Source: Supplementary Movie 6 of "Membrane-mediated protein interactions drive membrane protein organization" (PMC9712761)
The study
The authors use high-speed atomic force microscopy (HS-AFM) to film an unlabelled membrane protein, the E. coli water channel Aquaporin-Z (AqpZ, W14A mutant, a tetramer), in bilayers of defined lipid tail length. Packed two-dimensional AqpZ arrays are adsorbed on mica, then lipid vesicles are added to form a continuous bilayer around them.

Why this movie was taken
It is the high-magnification view in C18 lipid (DOPC), about 15 min after a continuous bilayer formed. Colour shows height (brighter is higher); there is no fluorescence. In the arrays, neighbouring tetramers face opposite ways: the extracellular face protrudes about 1.5 nm above the membrane, the cytoplasmic face about 1 nm. Molecules moving too fast to be imaged can appear only as streaks along scan lines. Single panel, 1 frame/s, 0.17 nm/pixel, room temperature; the printed clock runs from 0 to 43 s. Scale bar 10 nm. The image field shifts within a black border, probably from frame alignment.

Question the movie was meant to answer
What do individual AqpZ molecules at the edge of an array do over time?

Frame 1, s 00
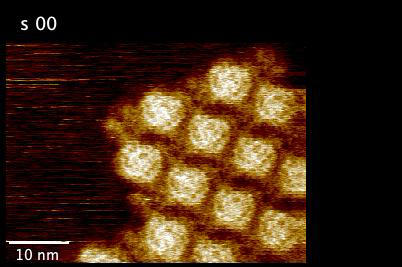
Aquaporin-Z is a bacterial inner-membrane channel that lets water cross rapidly in either direction along osmotic gradients. Four subunits form each tetramer, and each subunit carries its own pore. In these arrays, tetramers pack in alternating orientations. The tall, squarish blocks about 7 nm wide are therefore extracellular faces, spaced about 9 nm centre to centre, and the lower material between them is largely the cytoplasmic faces of inverted neighbours. Deeper gaps recur at the same place in each repeat of the lattice, so they belong to the packing itself and probably hold lipid.

The array meets fluid DOPC along a ragged border. An interior tetramer is held on all sides by opposite-facing neighbours, whereas an edge tetramer has fewer partners and should be easier to release. The experiment asks whether these edge molecules stay, leave or are replaced, and so how strongly the membrane holds proteins together in this lipid.

At time zero the lattice is ordered, and the tall tetramers at the border are as well defined as those inside, so they stay put while the tip scans them. Lower, blurred material fringes the border and may be inverted tetramers, fully or only intermittently bound. Beyond it the bilayer shows only brief streaks along scan lines, consistent with free AqpZ diffusing too fast to image, though scanning noise could contribute. One frame cannot show exchange.

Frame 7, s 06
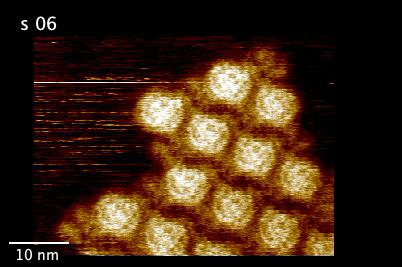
Edge tetramers are exchanging with the fluid membrane while the lattice behind them holds. A low, lobed molecule at the left border, probably an inverted tetramer, persists through 3 s and is gone at 4 s. The tall tetramer beside it is still there at 4 s but missing at 5 s, leaving its inner inverted neighbour exposed. Losing the first partner may have weakened the second's hold, though one sequence cannot prove cooperativity.

By 6 s a tall tetramer occupies a previously empty site in the next row, with low material beyond it. It sits in register with the lattice, so it has docked in a specific orientation against existing neighbours. It could be the departed molecule or another from the free pool; the streaks cannot identify it.

Each switch is complete between successive frames, suggesting brief transitions between bound and mobile states, presumably thermally driven, although tip forces might contribute. This qualifies the first note: edge tetramers can hold still for seconds, then leave.

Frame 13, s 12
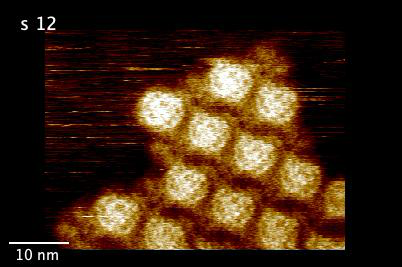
The left border has paused: no tetramer visibly leaves or docks there between 6 and 12 s, and the lattice behind it keeps its order. The recently docked tall tetramer holds its site in every frame, so it was captured stably rather than briefly colliding with the array, perhaps helped by the low, probably inverted partners on its inner and outer sides. The other tall tetramer of this border, there from the start and left facing the vacated notch, has a rounder outline than the squarer interior ones, probably because fewer neighbours restrain small wobbles or rotations, though tip dragging could also blur it.

The notch vacated earlier stays empty, even though streaks continue in the adjoining bilayer. If those are free AqpZ, passing nearby is not enough: a tetramer probably has to arrive in the right up-or-down orientation and rotate into register before it binds. On the right flank, at the limit of view, low material as high as an inverted tetramer appears beside two tall ones at 8 s only, cut off along a scan line; it was probably a molecule that bound for a second or less. The low, probably inverted molecules at the tips of the array persist, so at least some are bound for seconds. Exchange therefore looks intermittent, with quiet bound periods between abrupt switches, as expected for random single-molecule binding.

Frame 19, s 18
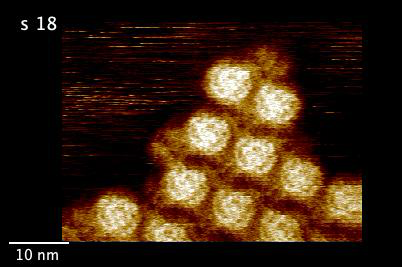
A tall tetramer that had belonged to the border since the start now leaves, so release is not limited to recent arrivals. It remains in register through 15 s and is gone at 16 s. The tetramer captured at 6 s is a different molecule farther along the border and is still bound at 18 s, about 12 s so far. The low, probably inverted molecule between the vacated site and the outermost tall tetramer is still recognisable at 16 s, shrinks to a faint fringe at 17 s and is absent at 18 s. That fringe could be a loosened molecule or one that left partway through a scan. Another low molecule, on the inner side of the captured tetramer, also fades to roughly half its signal from 16 s, so it may be loosening or already gone.

This is a second stepwise loss, now with the tall partner leaving first, so both orientations seem able to leave. Losing a contact probably makes the next escape easier. The inverted molecule on the other side of the vacancy also lost that partner, yet stays; both seem to have kept two tall neighbours, so chance probably decides which leaves. The better-connected tetramers behind hold their places. Streaks persist beside the vacancy, consistent with released AqpZ diffusing in the DOPC.

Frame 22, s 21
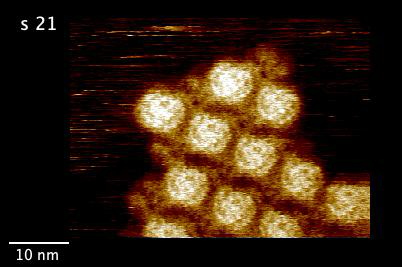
Aquaporin-Z is both rejoining and leaving the array, so its edge is a reversible assembly rather than one that only erodes. A low, probably inverted tetramer fills the vacancy between two tall neighbours at 19 s and stays. A short streak crosses the adjacent outer site at 20 s, possibly a brief contact, and a tall tetramer occupies it at 21 s. Rebinding reverses the previous order of loss: the inverted partner probably completes a better docking site for the tall one. Whether these are the same molecules cannot be known.

Farther along the border, the tall tetramer captured at 6 s and the low material outside it are cut off along one disturbed scan line at 19 s and are gone by 20 s, so they probably left together partway through that scan, after about 13 s bound. Capture at this edge is thus reversible, although the disturbance leaves tip-assisted release possible. The inverted molecule on its inner side, already fading from 16 s, has also gone by 20 s, so lost support may have come first. By 21 s another probably inverted tetramer occupies that inner notch, contacting two tall tetramers, so docking can happen without the departed outer one. The interior lattice keeps its order, confining visible exchange to poorly connected sites.

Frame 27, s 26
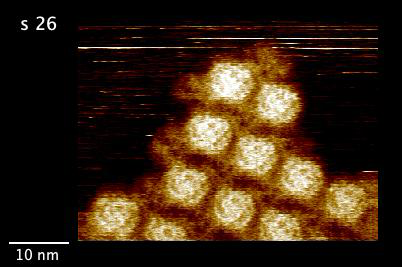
Aquaporin-Z exchanges at two edge sites here, one filling and one emptying, while the lattice behind keeps its order. The edge is quiet through 24 s. At 25 s a tall tetramer docks farther along the border, refilling the site vacated around 20 s, and it remains at 26 s. It sits against the inverted tetramer that bound by 21 s, which supports the idea that an inverted partner prepares a site for a tall one. At 26 s low material, probably a second inverted partner, appears on its outer side, so a docked tall tetramer may in turn offer a site to an inverted one.

The tall tetramer that joined at 21 s is still bound at 25 s but gone at 26 s, a stay of about 5 s, whereas the earlier occupant of that site lasted from the start until at least 15 s. Such spread is expected for random unbinding. Both low, probably inverted neighbours remain, so losing a tall partner does not immediately release them. A hop from this site to the newly filled one is unlikely, because both are occupied in the 25 s frame and, if the tetramer cut off at 19 s left mid-scan, the newly filled site is the one scanned first. A brief bright patch on one inverted molecule at 24 s lies beside a scan-line disturbance, so it is weak evidence of contact.

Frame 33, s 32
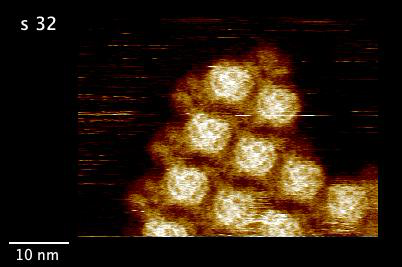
Aquaporin-Z again leaves the array's edge one molecule at a time. The tall tetramer that docked at 25 s, farther along the border, still has low, probably inverted material on its outer side at 27 s. That material is gone at 28 s, about 2 s after it appeared, yet the tall tetramer holds its site through 29 s and is absent at 30 s, after about 5 s bound. Losing the outer partner probably removed a stabilising contact, but the delay of about 2 s suggests the remaining contacts can still hold it briefly until a random fluctuation frees it. Only faint scan-line streaks lie near the site at 30 s, so tip help is possible but poorly supported.

The inverted tetramer behind it stays bound through 32 s, now exposed to lipid but still flanked by two tall neighbours. This again suggests that two such contacts are enough for stays of seconds. Both vacated outer sites remain empty despite continuing streaks in the bilayer, and the better-connected tetramers keep their places. At 32 s, however, the space between two tall tetramers inside the lattice fills with streaky height, which could be an extra mobile molecule or unstable tip contact.

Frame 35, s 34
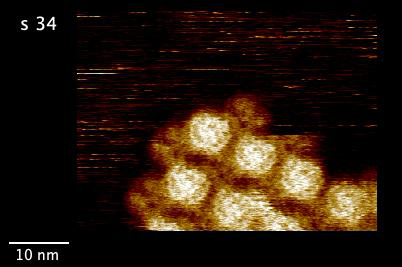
Aquaporin-Z has now lost a whole terminal row, revealing a collective route to release. At 33 s both tall tetramers and the left inverted partner are present, but the outer tall tetramer and its distal inverted neighbour are cut off along the same scan line. The inward parts are imaged and the outward parts missing, as in the 19 s loss, so they probably vanished partway through the frame, and by 34 s all four are gone. This qualifies my view of the edge losing one molecule at a time: the row may have detached as a unit, or one loss may have rapidly destabilised the rest. A bright disturbance at the cut makes tip assistance plausible.

The inner inverted tetramer survives, now exposed but still touching two tall neighbours. Streaks now cross the vacated bilayer, consistent with freed AqpZ diffusing in DOPC. On the right flank, the low molecule in the notch below the lost row, there since the start, ends abruptly along a scan line at 34 s, so this inverted tetramer probably also escaped mid-scan once the row beside it had gone. The streaky tall patch that appeared inside the lattice at 32 s persists.

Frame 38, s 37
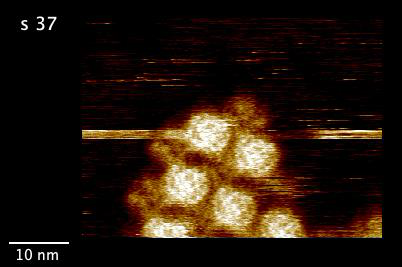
Aquaporin-Z keeps leaving the array, and loss now runs along the right flank in steps, as each departure probably strips contacts from the next molecule. The low, probably inverted tetramer cut off mid-scan at 34 s is absent at 35 s, which confirms its escape. Its tall neighbour has gone too, though it was well defined one second earlier. The next tall tetramer holds at 35 s, is only half-imaged beyond a sharp scan-line cut at 36 s, and is absent at 37 s, so it probably left partway through that scan. The low, probably inverted molecule that linked it to the array is gone at 37 s as well.

The low molecule newly exposed between the remaining tall tetramers appears broken into streaks at 37 s, probably an inverted tetramer loosening or rapidly binding and unbinding. Just inside, the streaky tall patch that had merged two tetramers since 32 s resolves into two separate ones; an extra mobile molecule or tip disturbance could have blurred them.

The left-flank tetramers and the inverted molecule at the array's tip stay bound, so release is local rather than wholesale melting.

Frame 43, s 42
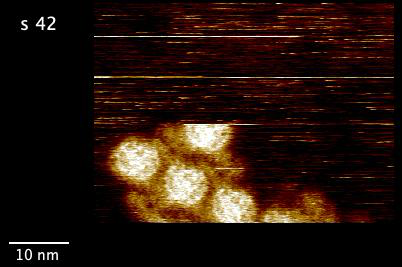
Aquaporin-Z exchanges in both directions here, with docking on the flanks while the tip dismantles. Outside the lowest right-flank tall tetramer, a low, probably inverted molecule binds at 38 s, refilling the linking site emptied at 37 s. A tall tetramer joins it at 39 s but is gone at 40 s, whereas the inverted one stays through 42 s. The streaky molecule at 37 s sharpens by 38 s, so it probably settled back into its site rather than escaping then; it is absent only at 42 s.

The inverted tetramer at the tip leaves by 40 s, and its two tall partners follow. One leaves only a sliver at 41 s, and the other is cut off halfway at 42 s, suggesting each escaped mid-scan. This order fits contact loss destabilising the next molecule, although tip forces may have helped.

At 42 s a tall tetramer docks in register on the left flank, between two inverted neighbours. This is the site that lost its tall tetramer at 5 s, and it had stayed empty since, although both inverted neighbours were in place for most of that time. Suitable partners therefore do not guarantee quick capture. The array can still lose molecules at one exposed site while capturing them at another, fed by the mobile pool.

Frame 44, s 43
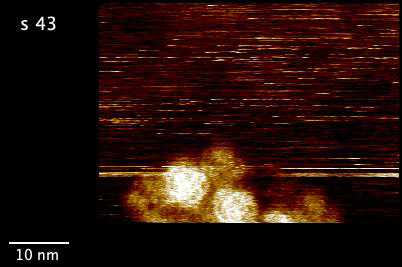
Aquaporin-Z loses its newest recruit and its exposed tip almost together, leaving a smaller array. The left-flank tetramer that docked at 42 s is gone at 43 s, so being in register between two inverted neighbours did not guarantee a long stay. The tall tetramer cut off mid-scan at 42 s is fully absent, confirming its escape, and the inverted molecule that linked these two has also left. That inverted molecule had held its place since the start, much of the time with only two tall neighbours, and went only as one of those was lost. Their shared contacts probably made the losses cooperative, though the order within this second is unresolved, and a scan-line disturbance leaves tip assistance possible.

The inverted tetramer just inside persists as a distinct low lobe against two tall neighbours, and the left-flank and right-flank inverted molecules also remain. Streaks cross the vacated bilayer, consistent with freed AqpZ diffusing in DOPC, but the bilayer far from the array is also noisier in this frame, so scanning noise contributes.

Across the movie, docking recurs but losses dominate in this field: once-interior tetramers held until departures exposed them, which suggests that neighbours, rather than permanent attachment, kept them in place.

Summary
Aquaporin-Z forms water-channel tetramers, which pack here with neighbours facing opposite ways. The number of occupied neighbours seems to influence how long each one stays. At 0 s the array had an ordered lattice behind a ragged edge facing fluid DOPC, where streaks probably mark free tetramers. Edge molecules left at 4–5 s, and a tall (extracellular-face) tetramer docked by 6 s and stayed until 19 s, about 13 s. A different tall tetramer, present from the start, left at 16 s, and an inverted partner followed by 18 s. That inverted site refilled at 19 s and the tall one at 21 s; this tall tetramer left at 26 s. Another docked at 25 s, where the 6 s arrival had been, and left by 30 s.

Loss then outpaced docking. Four molecules of the terminal row vanished between 33 and 34 s, and the right flank shed tall tetramers by 35 and 37 s. From 40 to 43 s the tip came apart, despite docking on the right flank at 38–39 s and the left flank at 42 s. Of nine tall tetramers visible at 0 s in the area still in view at the end, two remained, and the survivors kept lattice register. The viewed area also slid about 7 nm off the array's interior, so apparent shrinkage overall overstates the loss.

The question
Individual AqpZ molecules at the edge bind and leave reversibly, mostly in abrupt steps within about one frame. Tall tetramers seen to dock stayed about 13, 5, 5, 1 and 1 s; an inverted one that docked at 21 s was still bound at 43 s. Frames at 6, 19, 21, 25, 26, 38, 39 and 42 s show docking; those at 4–5, 16–20, 26, 28, 30, 34, 35, 37 and 40–43 s show loss. Well-surrounded molecules stay until departures expose them.

The movie answers what edge molecules do clearly, but why only partly. It cannot identify returning molecules, resolve sub-second steps or exclude tip-assisted release, especially after 33 s. Other HS-AFM work from this approach used minimal imaging force, but granted that tip effects can never be entirely excluded (PMC12412613). With one lipid and one field, the movie cannot show how tail length sets binding strength.

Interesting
First, inverted partners preceded tall ones at rebuilt sites (19 then 21 s; 21 then 25 s; 38 then 39 s), and all five tall dockings happened beside a bound inverted molecule. They may complete a docking site. Against this, the left-flank site filled at 42 s had stayed empty since 5 s beside inverted partners, and one inverted molecule arrived after its tall neighbour (25 then 26 s). Confidence is low, because events are few and low molecules are harder to see. Sorting many docking events by neighbour number and orientation would test this.

Second, losses clustered after 33 s, including a whole row within about a second. This could reflect cooperative unbinding, in which each departure weakens the next bond, or tip damage. I am moderately sure of the clustering but unsure of the cause. Varying tip force and scan rate, and comparing loss timing with independent-escape simulations, would separate these.

Third, one left-flank inverted molecule held from 0 to 42 s, including about 16 s (26–41 s) with only two tall neighbours, while outer tall partners came and went. Another, between two tall neighbours, held from 21 s to the end. Two contacts may suffice for long binding, or orientation may affect stability. Yet the inverted molecule that docked at 19 s, also with two tall neighbours after 26 s, was lost with its row by 34 s. Confidence is low from so few molecules; lifetimes of both orientations at matched contact numbers would decide.

